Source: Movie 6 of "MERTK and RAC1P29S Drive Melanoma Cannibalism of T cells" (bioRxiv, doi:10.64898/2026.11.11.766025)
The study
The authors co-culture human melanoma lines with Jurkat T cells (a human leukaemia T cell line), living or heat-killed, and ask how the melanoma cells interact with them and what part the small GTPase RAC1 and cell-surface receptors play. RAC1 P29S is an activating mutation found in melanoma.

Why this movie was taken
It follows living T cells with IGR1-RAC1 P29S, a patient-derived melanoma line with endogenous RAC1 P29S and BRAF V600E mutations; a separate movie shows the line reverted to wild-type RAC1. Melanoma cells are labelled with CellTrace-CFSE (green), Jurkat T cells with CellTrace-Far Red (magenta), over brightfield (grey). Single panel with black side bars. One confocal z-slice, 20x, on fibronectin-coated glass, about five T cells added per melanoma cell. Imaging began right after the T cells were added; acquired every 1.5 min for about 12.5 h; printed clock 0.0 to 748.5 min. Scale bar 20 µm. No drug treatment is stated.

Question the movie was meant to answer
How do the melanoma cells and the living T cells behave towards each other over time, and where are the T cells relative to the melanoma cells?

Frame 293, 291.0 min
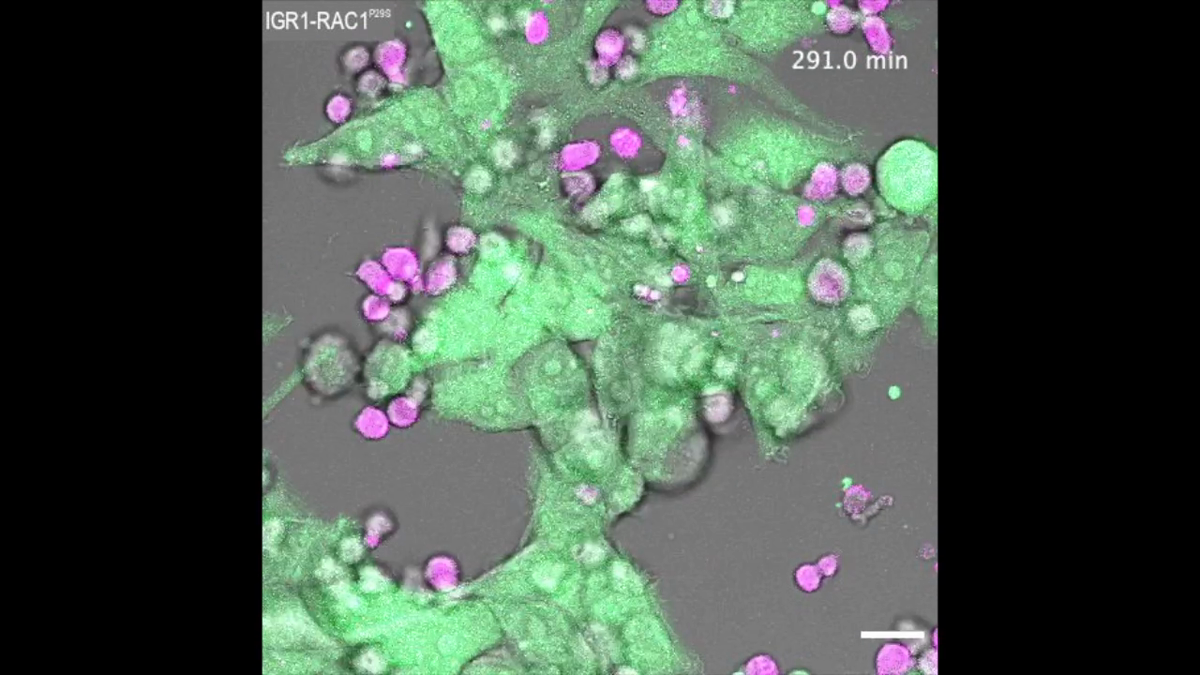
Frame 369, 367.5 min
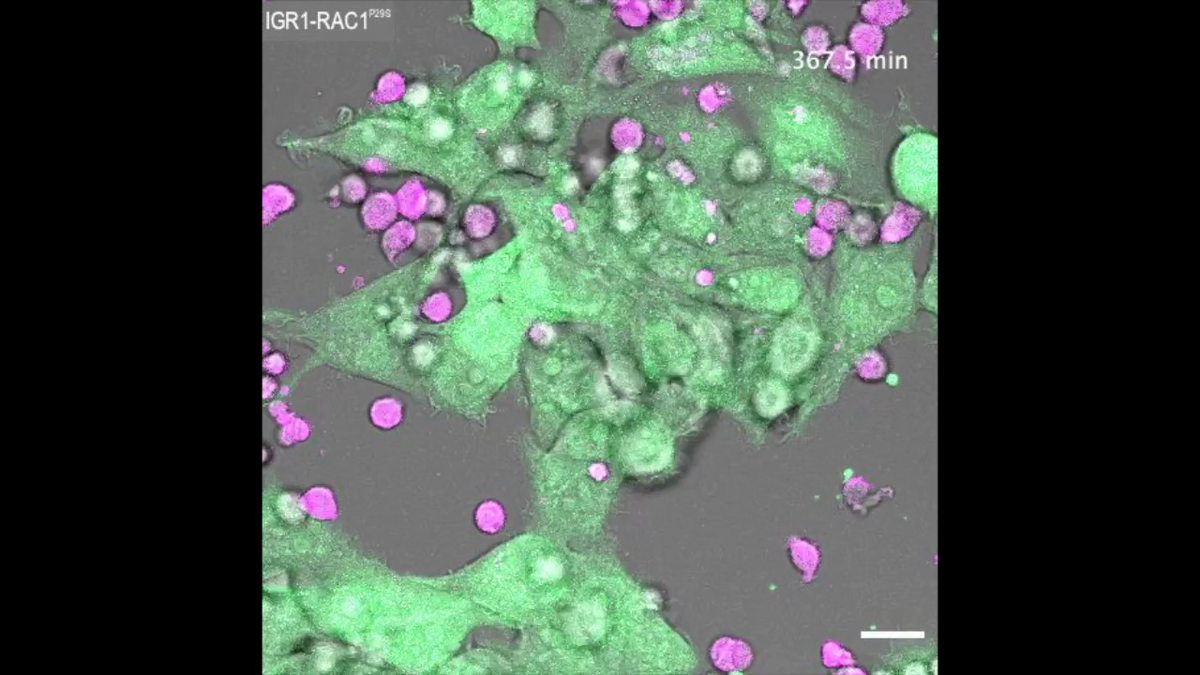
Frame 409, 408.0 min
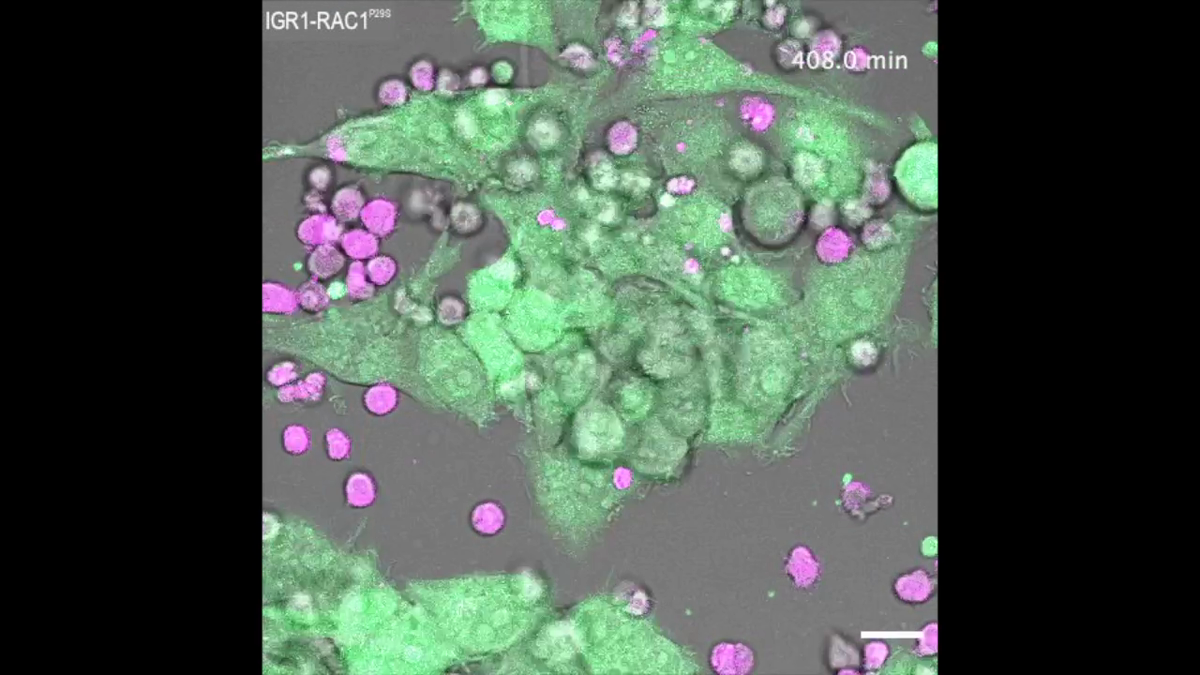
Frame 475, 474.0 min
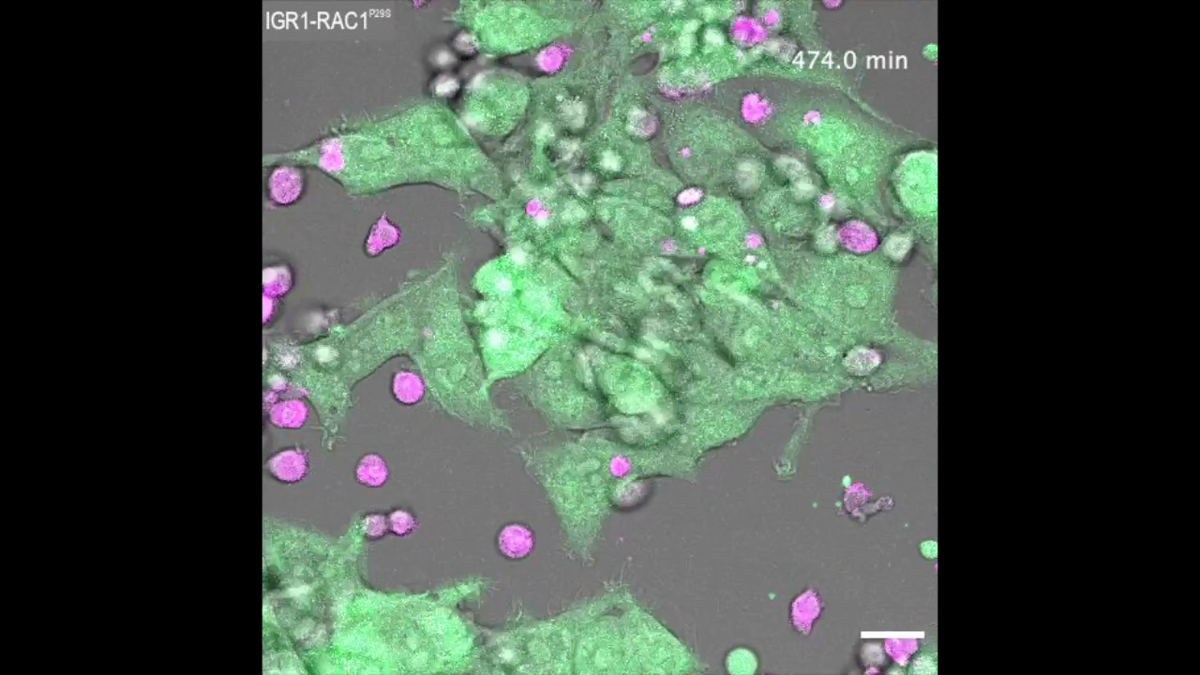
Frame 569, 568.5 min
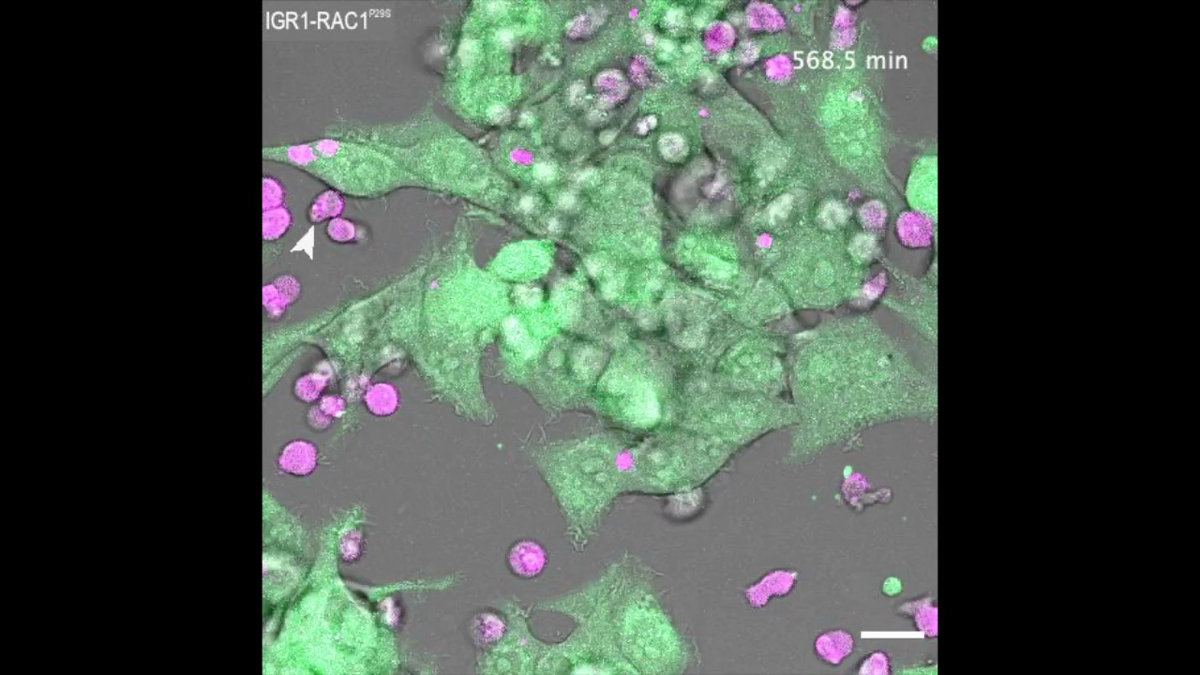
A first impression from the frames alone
One melanoma cell acts as a repeat eater. Seen: this cell holds a Far Red piece from about 287 min that later becomes two bodies, then apparently takes in T-cell material at about 586, 628 and 646 to 652 min. The daughter sheet facing the same bay has many T cells at its edges but shows only specks inside. Inference: uptake may be a cell state, with earlier cargo or a local receptor or RAC1 activity difference priming later uptake, rather than a uniform property of the line. Unequal exposure to dying T cells is the simple alternative.

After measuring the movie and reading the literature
One melanoma cell repeatedly takes in T-cell material
One melanoma cell took in T-cell material at least four times between about 140 and 655 minutes, while a neighbouring sheet touched by at least as many T cells for most of the time gained only specks; one cell in one optical slice cannot show why.

The tests needed for the interpretation could not be made here: there is no T-cell viability marker, no z-stack, no RAC1 or receptor readout, and I did not count entries per contact with dying targets for every cell. The observation stands; its cause is untested.

The upper-left melanoma cell took in T-cell material at least four times. Two entries were followed through its edge in focus: a T cell drawn in at frames 571-587 and a blebbing T cell taken in piecemeal at 627-653. Two came into focus inside after crossing out of plane: the first cargo at about 140-150 min, far earlier than the reader's 287, and another at 611-629. The early cargo later grows and separates into two bodies, which may or may not be a fifth entry.

The sheet across the bay was not short of T cells. In-focus contacts were higher there in three of four time windows, 3.26 against 2.68 overall, although about equal per length of edge and lower after frame 660. It gained only specks. At frame 667, one of 46 marked cells held more than two bodies, and it held six of 13, above random placement. But the cell was chosen because it looked unusual, fragments inflate the count, the null ignores exposure, and merging bodies within 32 px removes the excess (p=0.51).

Evidence on cause is mixed. A blebbed T cell was present at two of four entries, and the sheet's most persistent neighbour was an apparently intact T cell. In Movie 3, where all targets are dead, seven of 51 cells hold two or more bodies; clustering is nominal unmerged (p=0.013) and not significant after merging (p=0.08, 0.38). These favour chance meetings with edible targets. Against that, contacts were not fewer at the sheet, blebbed material lay beside it uneaten, and the authors call one target living. A stable difference in appetite remains open. Priming has no positive evidence, since in any cell that eats twice the first meal comes first.

The source already shows much of this. It reports multiple targets per P29S cell; Fig. 2G is this very cell taking in another T cell while holding two bodies; Fig. S2B and Movie 10 show uptake beside earlier cargo. Its time-lapse analysis does not separate melanoma cells. Successive uptake and unequal burden are known in fly macrophages, where high burden lowers later uptake. What is left is one time-ordered example in one melanoma cell.

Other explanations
(a) Stable cell-to-cell difference in appetite (receptor level, RAC1 activity, actin): about 30%. For: 6 of 13 bodies in 1 of 46 cells; contacts overall not lower at the neighbour. Against: one cell picked after the fact; no receptor or RAC1 readout; weak clustering in Movie 3.
(b) Priming by earlier cargo: about 5%. For: first cargo precedes the later entries. Against: true of any cell that eats twice; the next clear entry is about 435 min later (about 265 min if the ambiguous one counts); no unprimed matched control.
(c) Single-slice sampling: about 10% as the main reason the cell looks exceptional. Pale out-of-focus T cells crowd the central sheet, where Far Red is weak. Against: the entries themselves are seen, and the lower sheet is fairly flat.
(d) One T cell breaking into several bodies: about 5% as the main reason for the high count. It can explain the two early bodies and part of the final cluster, and the 32 px merge removes the excess (p=0.51); it cannot explain entries seen at separate times and places.

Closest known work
Nearest opened: PMC7612538 (passages). Drosophila macrophages eat successive corpses, carry very unequal burdens (none to 10 or more), modelling gives inequality from unrestrained uptake, and high burden lowers later uptake of wound debris. Same: successive uptake and unequal burden. Differs: professional phagocytes in vivo, and satiety rather than priming. Left as new: only a time-ordered example of this in one melanoma cell; the cause is not new knowledge.
PMC8325834 (passages): leukocyte engulfment by cancer lines including melanoma; no repeat-uptake analysis in the passages read.
Not opened, abstract openings only: PMC4912690 (corpse uptake primes macrophage inflammatory response), PMC9632905 (senescent tumour cells engulf, live imaging), PMC13079925 (hyperactive Rac and cannibalism by border cells).

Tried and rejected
Ring-based automatic engulfment scoring (75% threshold) missed bodies known to be inside the focal cell, so it failed its positive control and is not used. The 32 px merge removes the clustering (p=0.51) but also merges separately seen entries. Splice or duplicate artefact rejected. Frame 287 as first cargo rejected. Tests the claim needs that were not run: entries per contact with dying targets for every cell, contact durations, T-cell viability, z-stacks, a WT per-cell census, an exposure-weighted null, and any receptor or RAC1 readout. The last four data types or viability marks are largely absent from these movies; the WT census could have been done and was not.

